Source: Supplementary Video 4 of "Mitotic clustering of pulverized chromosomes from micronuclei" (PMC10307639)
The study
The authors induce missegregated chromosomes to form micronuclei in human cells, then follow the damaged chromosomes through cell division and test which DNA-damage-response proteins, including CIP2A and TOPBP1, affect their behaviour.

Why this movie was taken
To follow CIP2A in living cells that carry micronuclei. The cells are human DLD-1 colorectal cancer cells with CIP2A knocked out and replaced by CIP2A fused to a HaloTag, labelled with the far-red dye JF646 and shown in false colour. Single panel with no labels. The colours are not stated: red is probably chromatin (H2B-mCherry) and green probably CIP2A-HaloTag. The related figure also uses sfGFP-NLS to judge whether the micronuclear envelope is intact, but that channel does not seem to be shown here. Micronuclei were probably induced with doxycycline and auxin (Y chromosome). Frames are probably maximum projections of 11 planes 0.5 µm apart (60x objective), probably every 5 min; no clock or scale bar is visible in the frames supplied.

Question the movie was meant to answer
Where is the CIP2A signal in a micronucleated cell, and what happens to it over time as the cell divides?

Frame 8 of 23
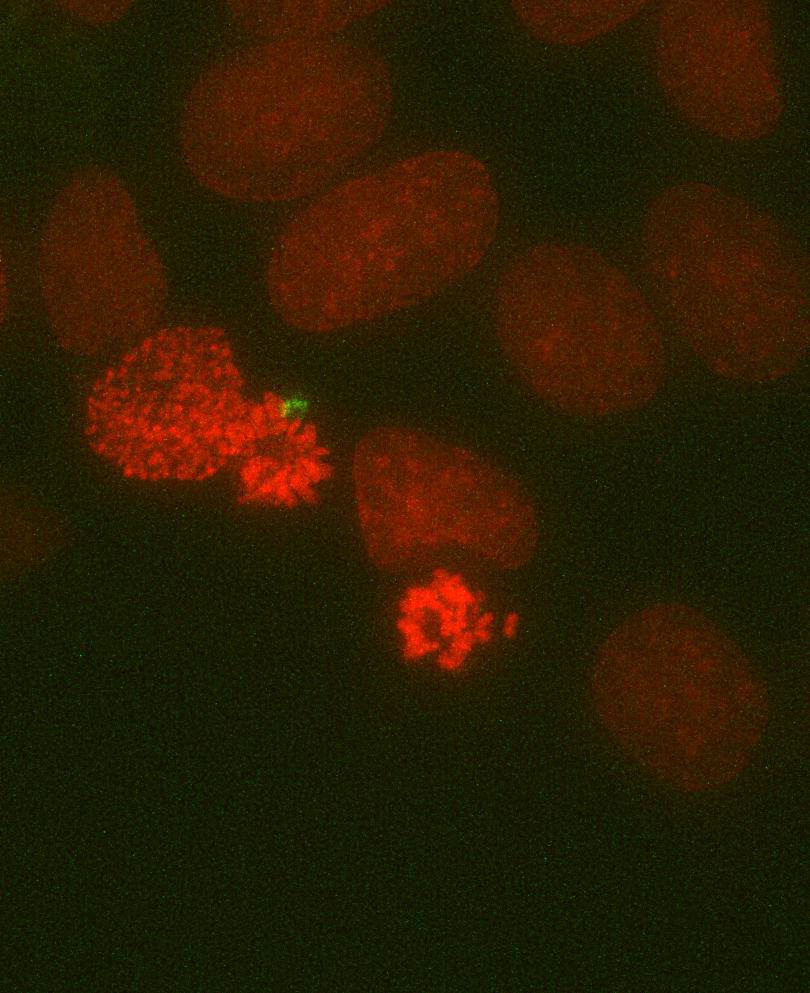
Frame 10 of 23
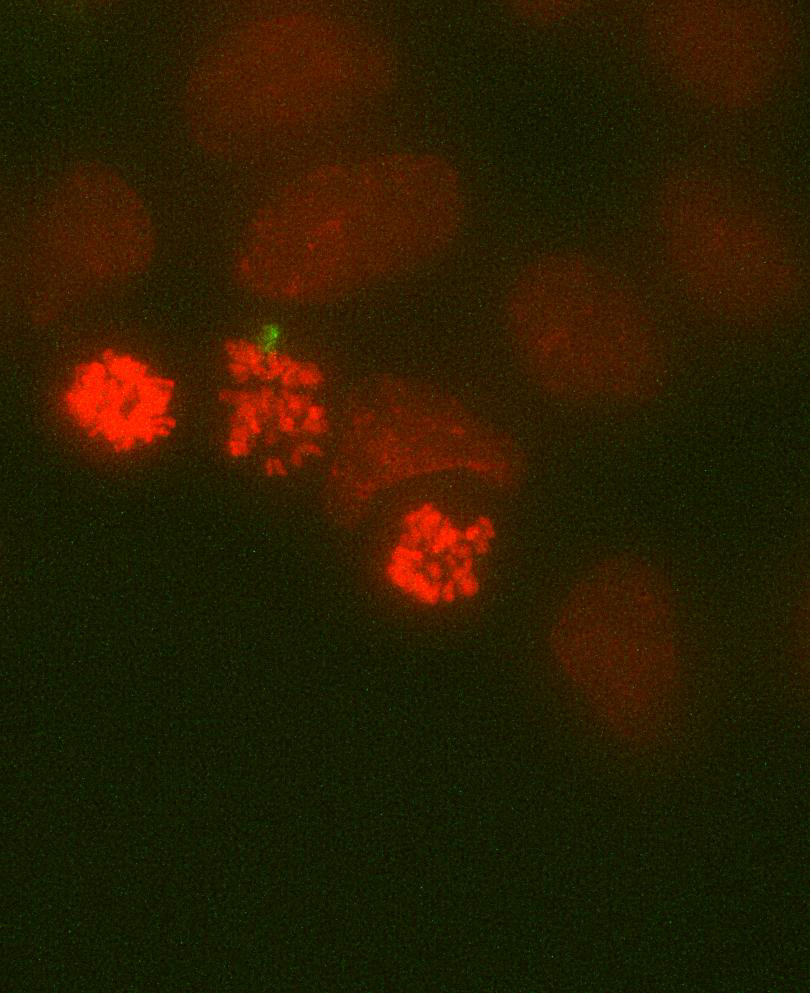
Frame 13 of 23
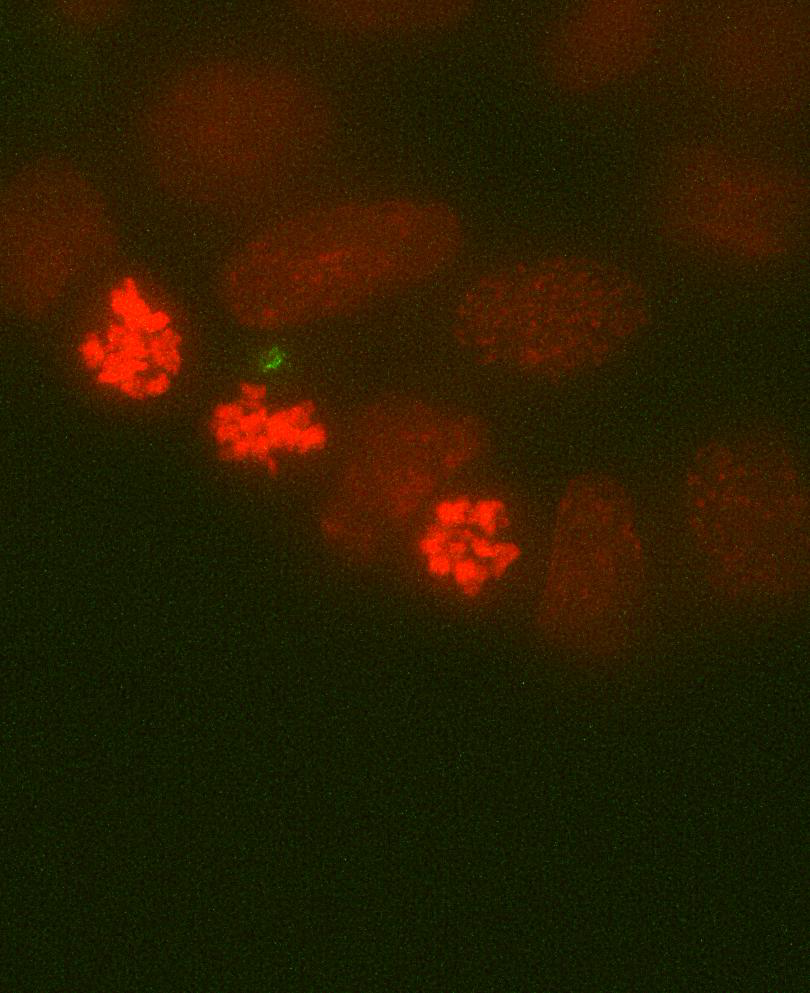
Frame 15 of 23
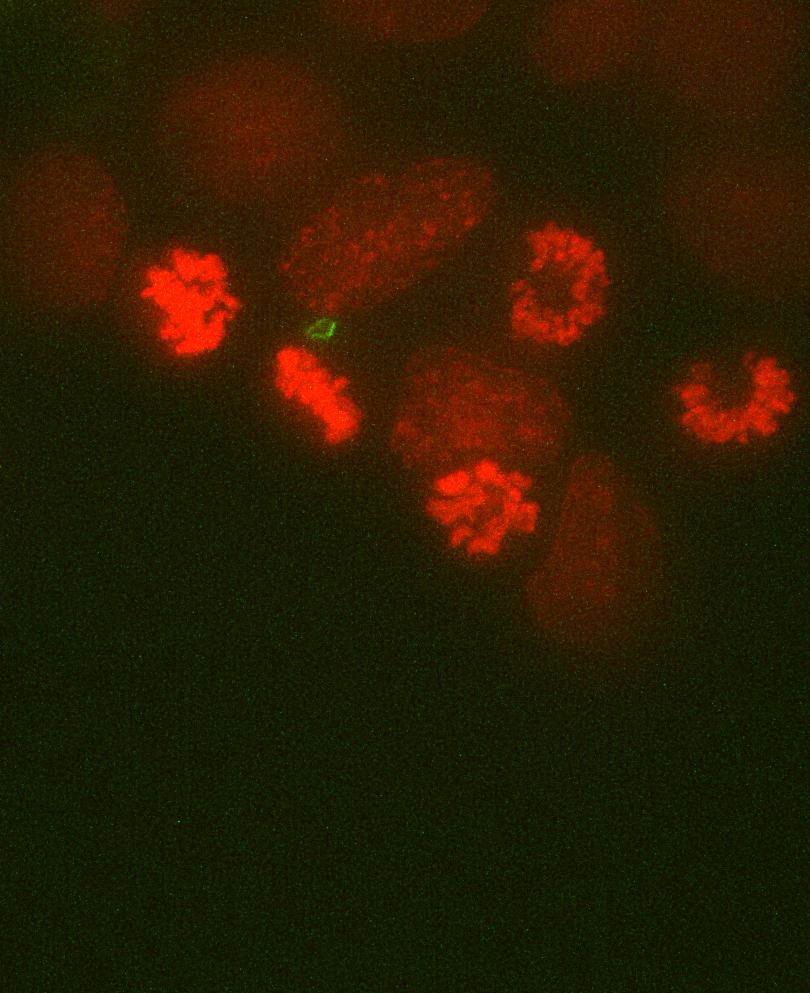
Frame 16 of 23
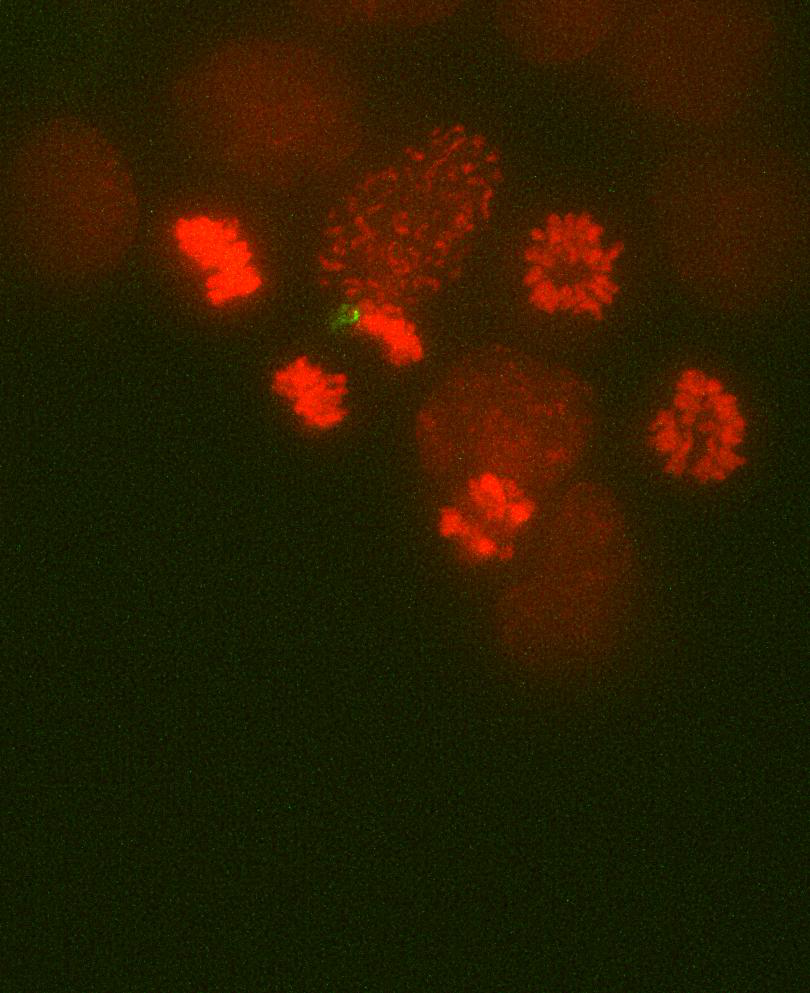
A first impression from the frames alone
The off-plate CIP2A assembly does not delay anaphase: both cells take about the same time. Frames: the CIP2A-bearing cell is first in prometaphase in frame 7 and in anaphase in frame 16. The left neighbour goes from ragged prometaphase in frame 9 to anaphase in frame 18. Each takes about nine intervals, roughly 45 min if frames are 5 min apart, although one cell keeps a body off its plate throughout. Established: one unattached kinetochore can hold the spindle checkpoint. Inference: the assembly carries no signalling kinetochore. This fits acentric fragments or an inactivated Y centromere, or a body without chromatin. The older cell, with an H2B-positive outlier and no CIP2A, never clearly reaches anaphase, which is an informative contrast within the same field.

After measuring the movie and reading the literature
One off-plate CIP2A body, no visible division delay
One dividing cell with a CIP2A-marked body lying away from its aligned chromosomes separated them about 45 minutes after nuclear breakdown, like one neighbour without such a body; this is too few cells to show that there is no delay, and larger studies had already reported that micronuclear chromosomes often fail to delay division.

What the claim needs first: a checkpoint marker on the body, and many cells with and without one. Neither exists here. The finding is therefore narrowed to one cell and one neighbour.

When a cell divides, an unattached chromosome can hold up separation of the rest. The first reader saw that a cell with a CIP2A-marked body away from its plate took as long to separate its chromosomes as a neighbour with no visible body, and inferred that the body sends no "wait" signal.

The timing is right. The CIP2A cell enters prometaphase in frame 7 and anaphase in 16; the neighbour in 9 and 18. Both take nine intervals, 45 min, and Figure 3d prints 45 min for the CIP2A cell. The body is clear of the plate in frames 13-15.

Several measurements speak against reading this as "no delay". It is 1 cell against 1, with about 10 min of error. The neighbour is large and has four-lobed daughters. The four other mitoses do not finish within the record; two last at least eight to nine intervals, one at least eighteen. In Video 2 a cell with a clustered off-plate Y signal took about 85 min. The long-arrested cell is no contrast, because its whole chromosome mass is abnormal.

What is seen in 2 of 2 cells is that anaphase starts although the body is still off the plate. From the last ordinary chromosomes clearly off the plate to anaphase is four frames in Video 4, five in Video 2 and four in the Video 1 reference cell. This fits ordinary chromosomes setting the time, but it was compared afterwards, by eye, in three cells. In Videos 4 and 2 the ordinary chromosomes beside the body align late, so an indirect delay is possible. Whether the body has no kinetochore, a weak one or an attached one is untested. "No chromatin" is not shown; a faint red excess is present in frames 1-2.

The paper prints this cell's 45 min and makes no timing comparison in the passages, figures and supplements read. The biology was already published: Soto et al. found similar mitotic timing in 17 cells with misaligned micronuclear chromatin and 50 controls, with low Mad1. Kinetochore-negative micronuclei did not significantly prolong HeLa mitosis, and PtK1 work agrees. What is left as new is one CIP2A-labelled example. I score it low.

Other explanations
1. A weak checkpoint signal from one small kinetochore, with a delay under about 10 min or too weak to hold anaphase (about 20%). For: resolution is +/- 10 min; Soto et al. raise the single-chromatid point. Against: nothing in this movie excludes it.
2. A real delay hidden because the neighbour is itself slow (about 12%). For: neighbour's abnormal outcome, two other cells at >=8-9 intervals, one >=18, Video 2 at 85 min. Against: the gap from last ordinary chromosome to anaphase is no longer than in Video 1 (4 frames each, n=1 each).
3. A working kinetochore in the body is attached and satisfied (about 7%). For: ordinary chromosomes beside the body also congress late (frame 12). Against: the body itself stays off the plate through 15; attachment not visible.
4. Slippage (about 1%): 45 min is too short.
The old cell is not an informative contrast: its whole chromosome mass is abnormal, its mitosis began before the movie, and its outlier cannot be assigned as the cause.

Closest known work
PMC6051344 (passages read), nearest: misaligned micronuclear DNA (n=17 cells) gave mitotic timing similar to untreated cells (n=50), with low Mad1, Aurora B and kinetochore proteins. Differs: RPE-1, not the Y system, no CIP2A label.
PMC6679434 (passages read): kinetochore-negative micronuclei did not significantly prolong HeLa mitosis; kinetochore-positive ones did (+28.8%). Differs: no CIP2A; prophase to telophase.
PMC6505630 (passages read): PtK1 micronuclear chromosomes unaligned at anaphase onset; poor checkpoint signalling suggested. Differs: intact micronuclei.
PMC10937182 (review, passages read): CIP2A-TOPBP1 clustering; also notes that mitotic breaks can delay mitosis, the opposite expectation.
PMC9288427, PMC12661054, PMC13354792: search results only, not opened.
Left as new: one example with the body marked by CIP2A.

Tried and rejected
Frame interval: 5 min holds. Repeated frames: none. Red saturation: 0.1-0.4% of pixels in frames 9-23, stages still readable. More comparators: four more mitoses, all censored. Red in the body as a test for "no chromatin": inconclusive. Old cell as contrast: rejected. Video 3 as a loss-of-CIP2A timing control: rejected. My earlier statement that anaphase follows alignment by 2-3 frames in both movies was too tight: frame-by-frame viewing of Video 2 shows the last clear outliers in 17, so I now count from the last clearly off-plate frame (4 and 5 frames).

